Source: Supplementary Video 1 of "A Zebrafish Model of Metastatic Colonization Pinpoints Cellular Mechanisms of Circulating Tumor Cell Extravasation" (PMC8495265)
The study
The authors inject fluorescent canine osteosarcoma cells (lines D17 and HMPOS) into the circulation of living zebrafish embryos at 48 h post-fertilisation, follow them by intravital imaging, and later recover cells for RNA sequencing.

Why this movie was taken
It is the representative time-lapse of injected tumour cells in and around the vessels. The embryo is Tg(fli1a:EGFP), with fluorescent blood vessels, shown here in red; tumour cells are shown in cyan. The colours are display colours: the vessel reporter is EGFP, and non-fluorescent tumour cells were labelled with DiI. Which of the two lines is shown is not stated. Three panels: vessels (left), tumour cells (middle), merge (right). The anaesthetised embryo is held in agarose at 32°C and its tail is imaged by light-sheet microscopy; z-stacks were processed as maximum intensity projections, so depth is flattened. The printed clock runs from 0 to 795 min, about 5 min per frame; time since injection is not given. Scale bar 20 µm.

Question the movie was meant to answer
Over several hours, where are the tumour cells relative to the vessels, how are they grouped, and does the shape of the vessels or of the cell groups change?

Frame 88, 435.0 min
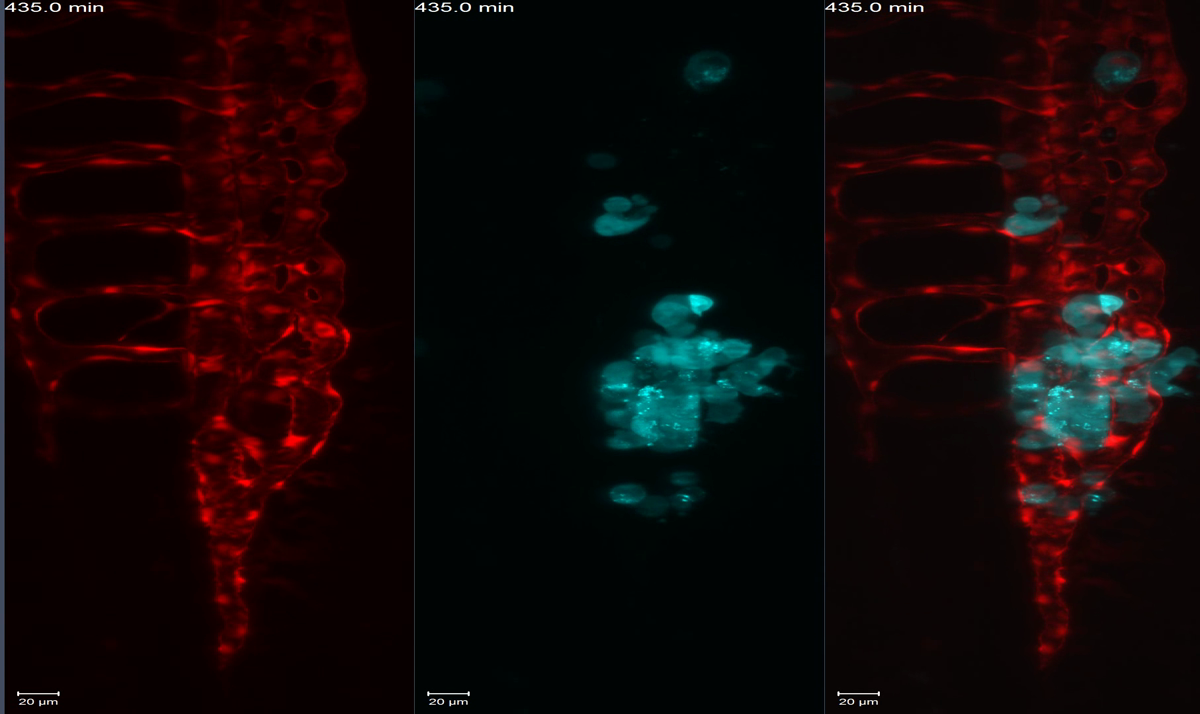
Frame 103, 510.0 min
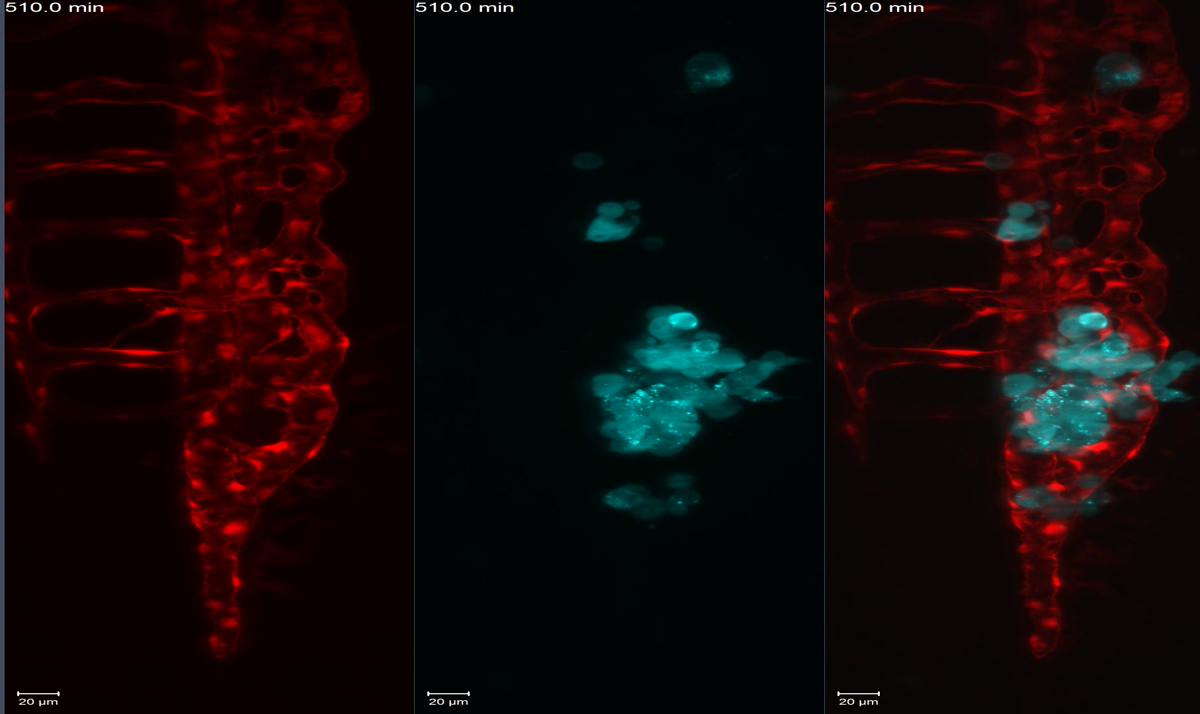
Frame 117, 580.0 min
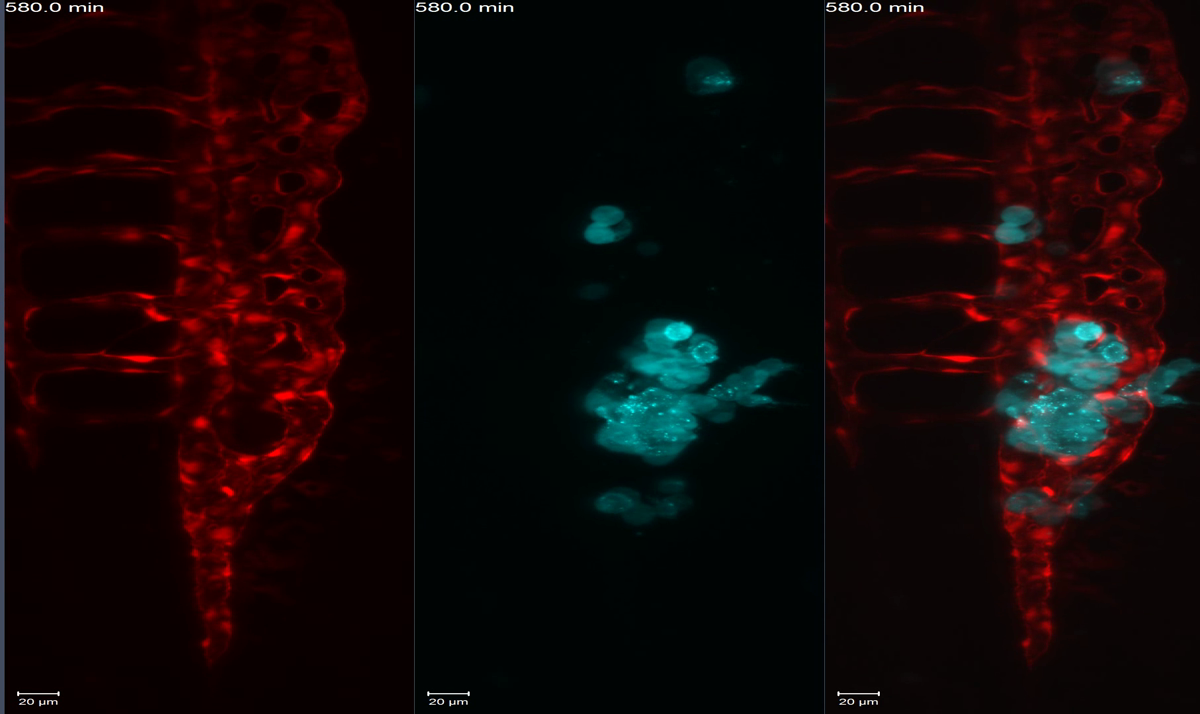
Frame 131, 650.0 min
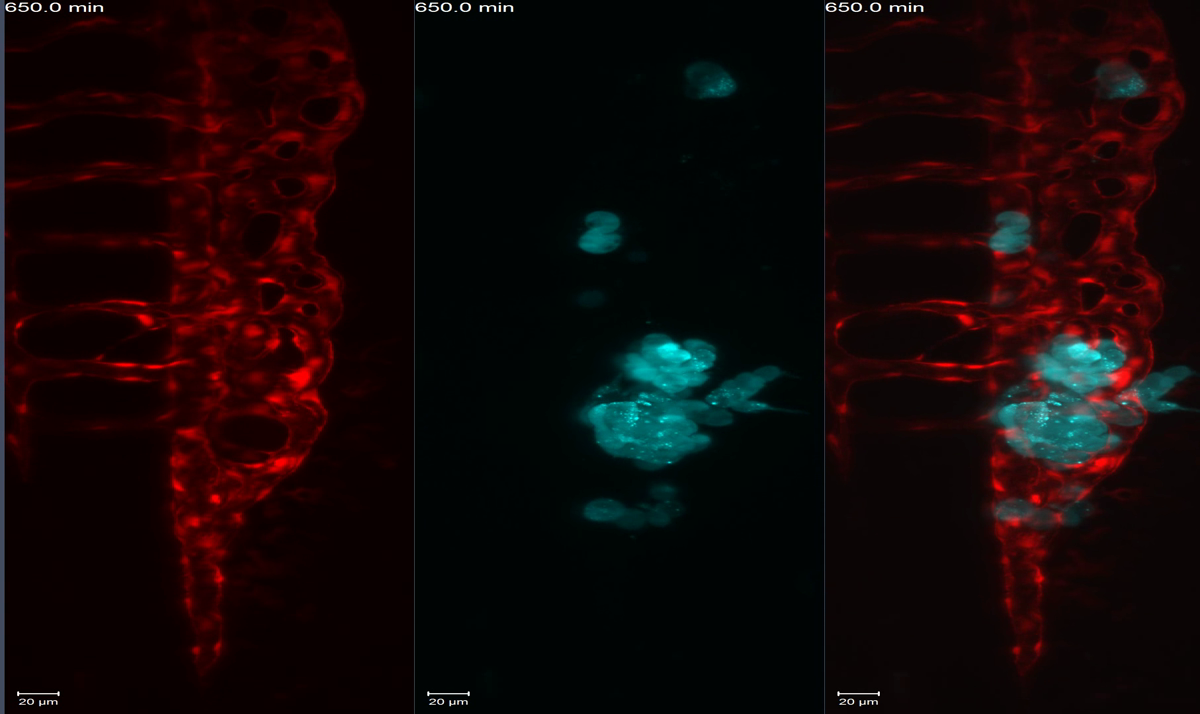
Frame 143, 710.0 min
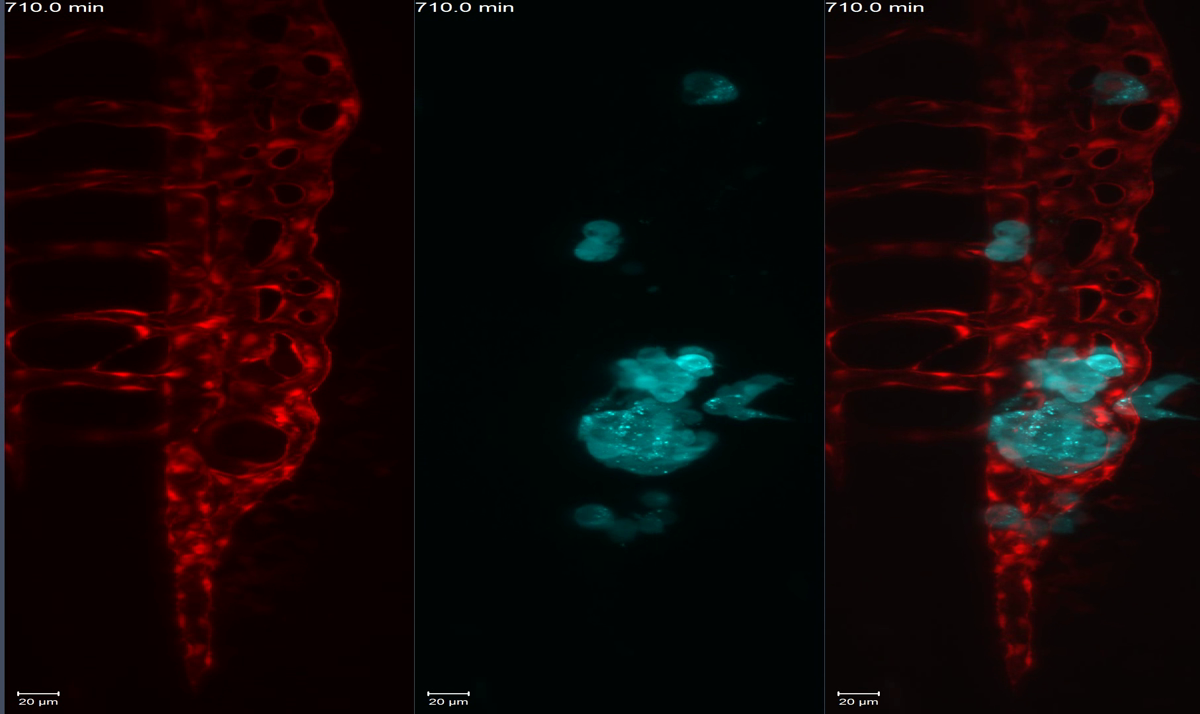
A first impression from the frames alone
A near-complete endothelial ring forms around a stationary tumour plug as the plug rounds into a smooth dome. Frames: a curved vessel border shows from about 385 min, is almost a full ring about 40 µm across by 650-760 min, and narrows across the tail while lengthening along it by 795 min. The cells inside round up over the same hours, and the ring centre stays almost free of endothelial signal. Known: endothelium can cover arrested tumour cells in zebrafish. Inference: the empty centre fits a distended lumen or a filled opening between channels at least as well as covering. The slow joint rounding suggests that plug tension and wall remodelling are coupled, which may be a separate outcome from crossing or covering.

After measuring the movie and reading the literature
Tumour plug sits in a vessel-rimmed gap
In one zebrafish filmed for thirteen hours, a clump of dog bone-cancer cells becomes smoother as a dark, vessel-edged opening appears around it, which the authors already show and describe as the clump lodged outside the vessels.

Everything here rests on one embryo. The tests that would settle where the mass lies, namely unprojected stacks, a lumen tracer and uninjected siblings, are not available.

A clump of canine osteosarcoma cells lodges in the zebrafish caudal vein plexus. Over 13 hours its ragged outline smooths while a vessel-rimmed dark oval emerges at the same place. The ring is real: rim completeness rises from about 0.7-0.8 to about 0.9 or more, and mass solidity from 0.87 to 0.96. Rim and mass move broadly with the tissue.

Several details were wrong or unsafe. The oval is already present near 175 min, not 385, and its first darkening coincides with a jump of the field, so its true start is unknown. Across the tail the ring widens from 33 to 48 µm, with a weak fall along it, the reverse of the first reading. Landmarks matched by eye suggest that the movie and Figure 1B differ in proportions by about 1.8-fold, probably because the movie is stretched.

What is the ring? The centre is far darker than plexus tissue (18-22 against 45-48 grey levels) but brighter than tumour-free openings in 49 of 50 measurements. That speaks against a simply empty gap. However, tumour cells already outside the vessel edge also carry red signal well above background (6 of 6 frames, one group), enough to account for the excess without endothelium. A thin sheet therefore cannot be excluded, and a second rim with weak signal over the dorsal part of the mass leaves room for partial covering. Tumour-free openings multiply in the same hours, as plexus meshes do in normal development, but this ring is about four times larger than any of them.

I infer, at about 60%, that the mass sits outside the vessels in an enlarged gap between channels; covering is about 20% and a distended lumen about 15%. The proposed coupling through plug tension is untested. The rim changes before the mass smooths in all 8 mass settings, but the interval runs from almost nothing to hours.

The source paper already shows this embryo in Figure 1B, describes vessel remodelling around the cluster and calls its end point an extravascular cavity, with exit confirmed by 3D rendering according to Methods. Covering and pocketing are published elsewhere. What remains new is a modest timing description, the tumour-free comparison and a warning about scale.

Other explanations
1. Endothelial covering, partial or nearly complete: about 20%. For: covering of cell masses is known; the second rim and weak dorsal red fit a partial sheet; centre slightly brighter than openings. Against: no clear en-face signal over most of the mass, and the excess is no larger than over extruded cells.
2. Mass still inside a distended lumen: about 15%. For: it began among plexus channels, and stretched endothelium is dim. Against: two walls should add signal; centre 18-22 against a plexus median of 45-48. No lumen marker, so not excluded.
3. Chance overlap in depth, or an imaging artefact: about 5%. For: projection, field jump, unequal scaling. Against: tipward rim and mass edge coincide and co-move; background stays at 10-11; fine detail falls rather than rises, so sharper focus does not explain the ring.
4. Plug tension coupled to wall remodelling: cause untested, and the data do not support plug rounding coming first. Rim half-change falls at frames 74-86 in 3 of 3 thresholds; mass-solidity half-change falls later, at frames 88-134, in 8 of 8 settings. The lag ranges from about 2 to 60 frames depending on settings, the roughness measure gave no clear half-time (frames 58-94), and there is only one embryo.

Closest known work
Nearest: PMC8495265, the source (opened): same embryo and ring, read as angiopellosis. Left as new: only timing, the tumour-free comparison and the scaling warning.
PMC4277486 (passages opened): HeLa emboli in zebrafish; quiescent masses covered by a new endothelial leaf (9 of 17 events covering only, 5 invasion, 3 mixed, 11 h). Same: passive mass, wall remodelling over hours. Differs: caudal artery, a covering sheet shown in 3D.
PMC8222393 (passages opened): endothelial pocketing of arrested cells in the caudal plexus with electron microscopy and VEGFR dependence. Differs: passages read score individual cells, not a large cluster.
PMC10706262 (passages opened): plexus meshes grow, reshape and merge without tumour; 39 of 62 larger meshes grew by more than 50%, 28-48 hpf. Same: endothelium-rimmed openings. Differs: no tumour, mainly earlier stage.
PMC6026200: search opening only.
The original angiopellosis papers cited by the authors were not retrieved and stay untested leads.

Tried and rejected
- "Centre as empty as tumour-free openings": withdrawn after matched medians; centre brighter in 49 of 50.
- A fixed lead of about 90 min for the rim: withdrawn; order holds in all settings but the size does not.
- Mass lower-edge roughness for timing: ambiguous.
- Bleed-through: pixel correlation near zero, yet extruded cells carry red above background; unresolved.
- Focus as cause: fine detail falls.
- Cell roundness as scale check: inconclusive.
- Red over single tumour cells above plexus: no object met the criteria.
- First registration script failed, repeated.

